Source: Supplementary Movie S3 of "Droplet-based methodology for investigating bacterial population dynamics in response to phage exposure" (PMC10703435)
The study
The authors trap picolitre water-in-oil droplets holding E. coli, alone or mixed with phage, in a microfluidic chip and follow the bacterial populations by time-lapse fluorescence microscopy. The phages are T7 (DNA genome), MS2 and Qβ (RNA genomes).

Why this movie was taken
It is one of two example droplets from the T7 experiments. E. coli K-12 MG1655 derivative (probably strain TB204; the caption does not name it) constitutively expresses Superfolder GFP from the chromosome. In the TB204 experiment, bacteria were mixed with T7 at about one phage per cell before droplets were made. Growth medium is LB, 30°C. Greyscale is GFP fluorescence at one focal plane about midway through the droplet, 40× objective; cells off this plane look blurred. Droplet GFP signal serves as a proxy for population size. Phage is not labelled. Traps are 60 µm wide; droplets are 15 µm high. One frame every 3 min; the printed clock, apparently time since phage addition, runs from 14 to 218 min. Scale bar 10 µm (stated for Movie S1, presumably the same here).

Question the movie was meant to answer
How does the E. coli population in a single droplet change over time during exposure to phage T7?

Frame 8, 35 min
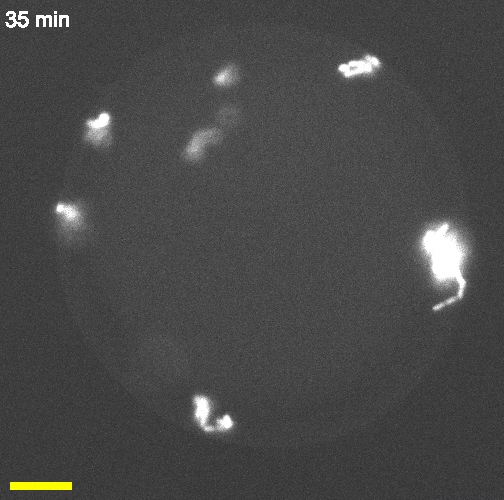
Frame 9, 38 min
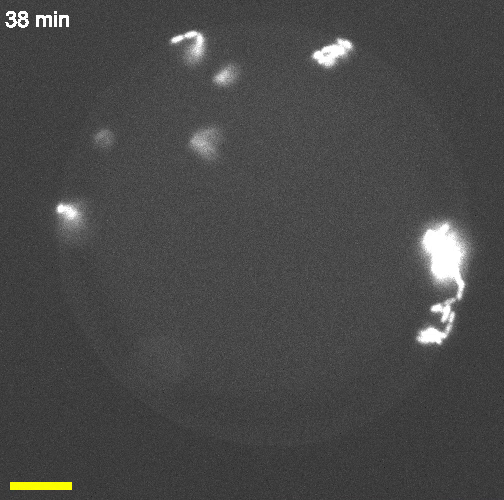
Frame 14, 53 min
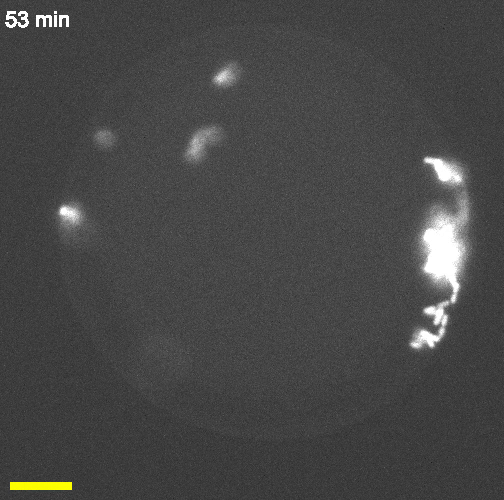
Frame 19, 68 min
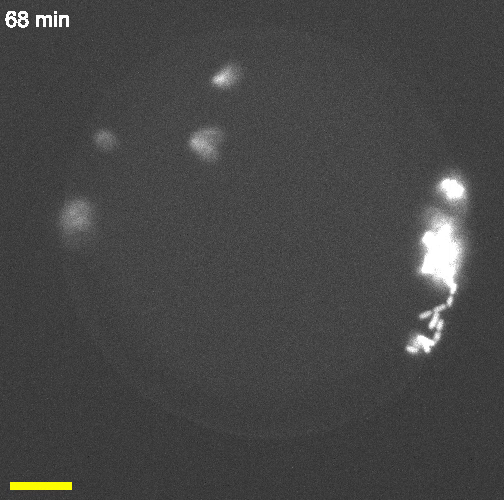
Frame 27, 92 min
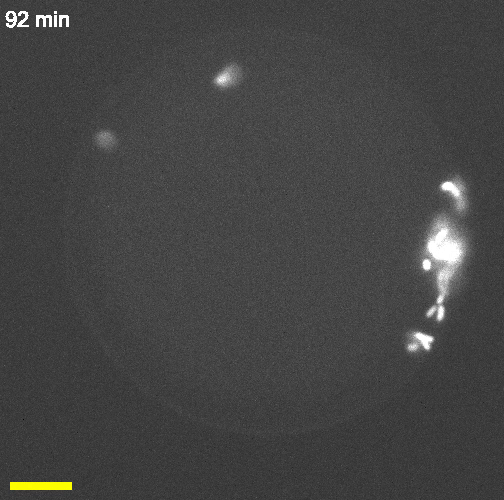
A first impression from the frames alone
Growth stalls well before the first probable bursts, which does not fit a simple wave seeded by those bursts. By the notes' measurements, held GFP stops rising at about 47 min, the first probable bursts come at 62-65 min, and most isolated cells last until 83-104 min. If the late cells were infected only by phage released at 62-65 min, they should still have been growing between 47 and 65 min. Either many were infected early and had a latent period of an hour or more with host expression shut off, or growth stopped for a reason other than phage (osmotic stress, oxygen, surface contact) and slow physiology then delayed lysis. Known: T7 usually lyses cells in about half an hour in rich medium. Inference: stalled hosts could support a slow T7 cycle, so stall and delay may share one cause.

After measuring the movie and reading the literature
Bacteria barely grew long before phage destroyed them
In one droplet mixed with the virus T7, the few bacteria that could be followed one by one grew little or not at all and then vanished abruptly, most at 80 to 104 minutes; the population "stall" at 47 minutes coincides with the first probable cell losses, so it is not shown to come well before them.

Two things cannot be tested here: when each cell was infected, and how the same strain grows at this density without phage. The cause of the slow growth therefore stays open.

T7 is expected to burst E. coli in about half an hour at 30 C. The first reader saw total GFP stop rising at 47 min, dated first bursts to 62-65 min, and noted that many cells last to 83-104 min.

The population peak at 47 min is real, and so are the late losses: 4 of 4 isolated objects go at 80-104 min. The claimed gap between stall and first burst is not established. The left group loses a cell-sized amount of light at 47-50 min and again at 62-65 min, and a motionless faint cell disappears at 56-59 min. Two of these three losses precede 62 min, although the first might be a departing cell.

Only two objects can be followed unmixed from the start. The lone cell barely grows throughout. The edge pair grows slowly, doubling in about 127 min, and then almost stops near 44-47 min, so one of two supports the reader's slowdown. Bleaching is unlikely to explain the flatness, since the two survivors keep their light for 90 min and growth is detected in 2 of 2 objects in the MS2 movie. In the second T7 droplet one cell gains about 18% by 44 min, two others are flat later, and they are lost at 83-101 min.

The reader is right that late-lost cells were not growing freely before a release at 62-65 min. That does not exclude later rounds of infection, because slow cells need not have been infected. The droplet is crowded, with light equal to about 40-65 cells in 28 pL, and slow T7 adsorption with a 34.5 min lag has been measured in dense droplets. I favour slow, crowded cells infected at different times (about 45%). Against this, the total falls continuously between 62 and 83 min, so separate rounds are not resolved, and several cells vanish in the same interval at 89-92 min. Early infection with a long latent period remains possible (about 25%).

The paper already plots the plateau and slow decline (Fig. 2C) and dates lysis onset at 43 min, which my first losses roughly support. Slower T7 cycles in poorly growing hosts are known. What is left is a small single-cell description from two droplets. TB204 droplets without phage at the same density, and a T7-promoter reporter, would decide.

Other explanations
(1) Most cells infected early, host expression shut off, latent period 80-90 min (about 25%). For: flat lone cell; synchronous late losses in both T7 droplets. Against: the edge pair and the S2 cell still gained 18-20% by about 44 min, at a rate close to S4 cells; two to three times the usual latent period; MOI 1 leaves about 37% uninfected by Poisson; some S2 cells still change position at 80-86 min. 
(2) Other arrest (surface, oxygen, handling) slowing the phage cycle (about 20%). For: followed cells sit still, survivors do not grow. Against: cells in S1 and S4 grow in the same device. 
(3) Fast-growing uninfected cells first exposed at 62-65 min (under 3%): contradicted by the traces; here the first reader is right. 
(4) Bleaching, focus or saturation makes cells look flat (about 7%): survivors are stable, but bleaching balanced by slow synthesis is not excluded and the large cluster is unmeasurable. 
(5) The 47->50 step is a departing cell (about 25% for that event); the first loss would then be 56->59 min, still before 62 min.

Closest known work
PMC10703435 (opened, source): population plateau and decline already plotted and dated. Left as new: traces of a handful of single cells and the dating of 3 early losses. 
PMC13121708 (opened, passages; nearest outside paper): T7 in droplets at 1.83e9 cells/mL, lag 34.5 min, slow effective adsorption 0.005-0.006/min; staggered lysis, dye-based, no single-cell growth. 
PMC13483400 (opened, passages; model): slow hosts lengthen latent period or reduce burst; T7 keeps lysing starved hosts; cites You et al. 2002, which I did not open. 
PMC5014867 (opened, passages): T4 in stationary cells; cites extended T7 latent period in starved E. coli. 
PMC5911998, PMC11323501 (search abstracts only): host growth rate and T4; lysis-time variation.

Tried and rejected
Global-background sums made the left-group trace ambiguous after 65 min (97k->83k->93k); subtracting a late empty-droplet template gave clean steps. Length was not measured (cells out of focus). The large cluster is saturated and was not counted. Swimmers were not tracked at 3-min intervals. An earlier draft said isolated cells had no slowdown at 47 min and that S4 cells grew at least twice as fast; the edge pair counts against both, and both are withdrawn. Searches found no single-cell T7 latent-period study in a matching device.

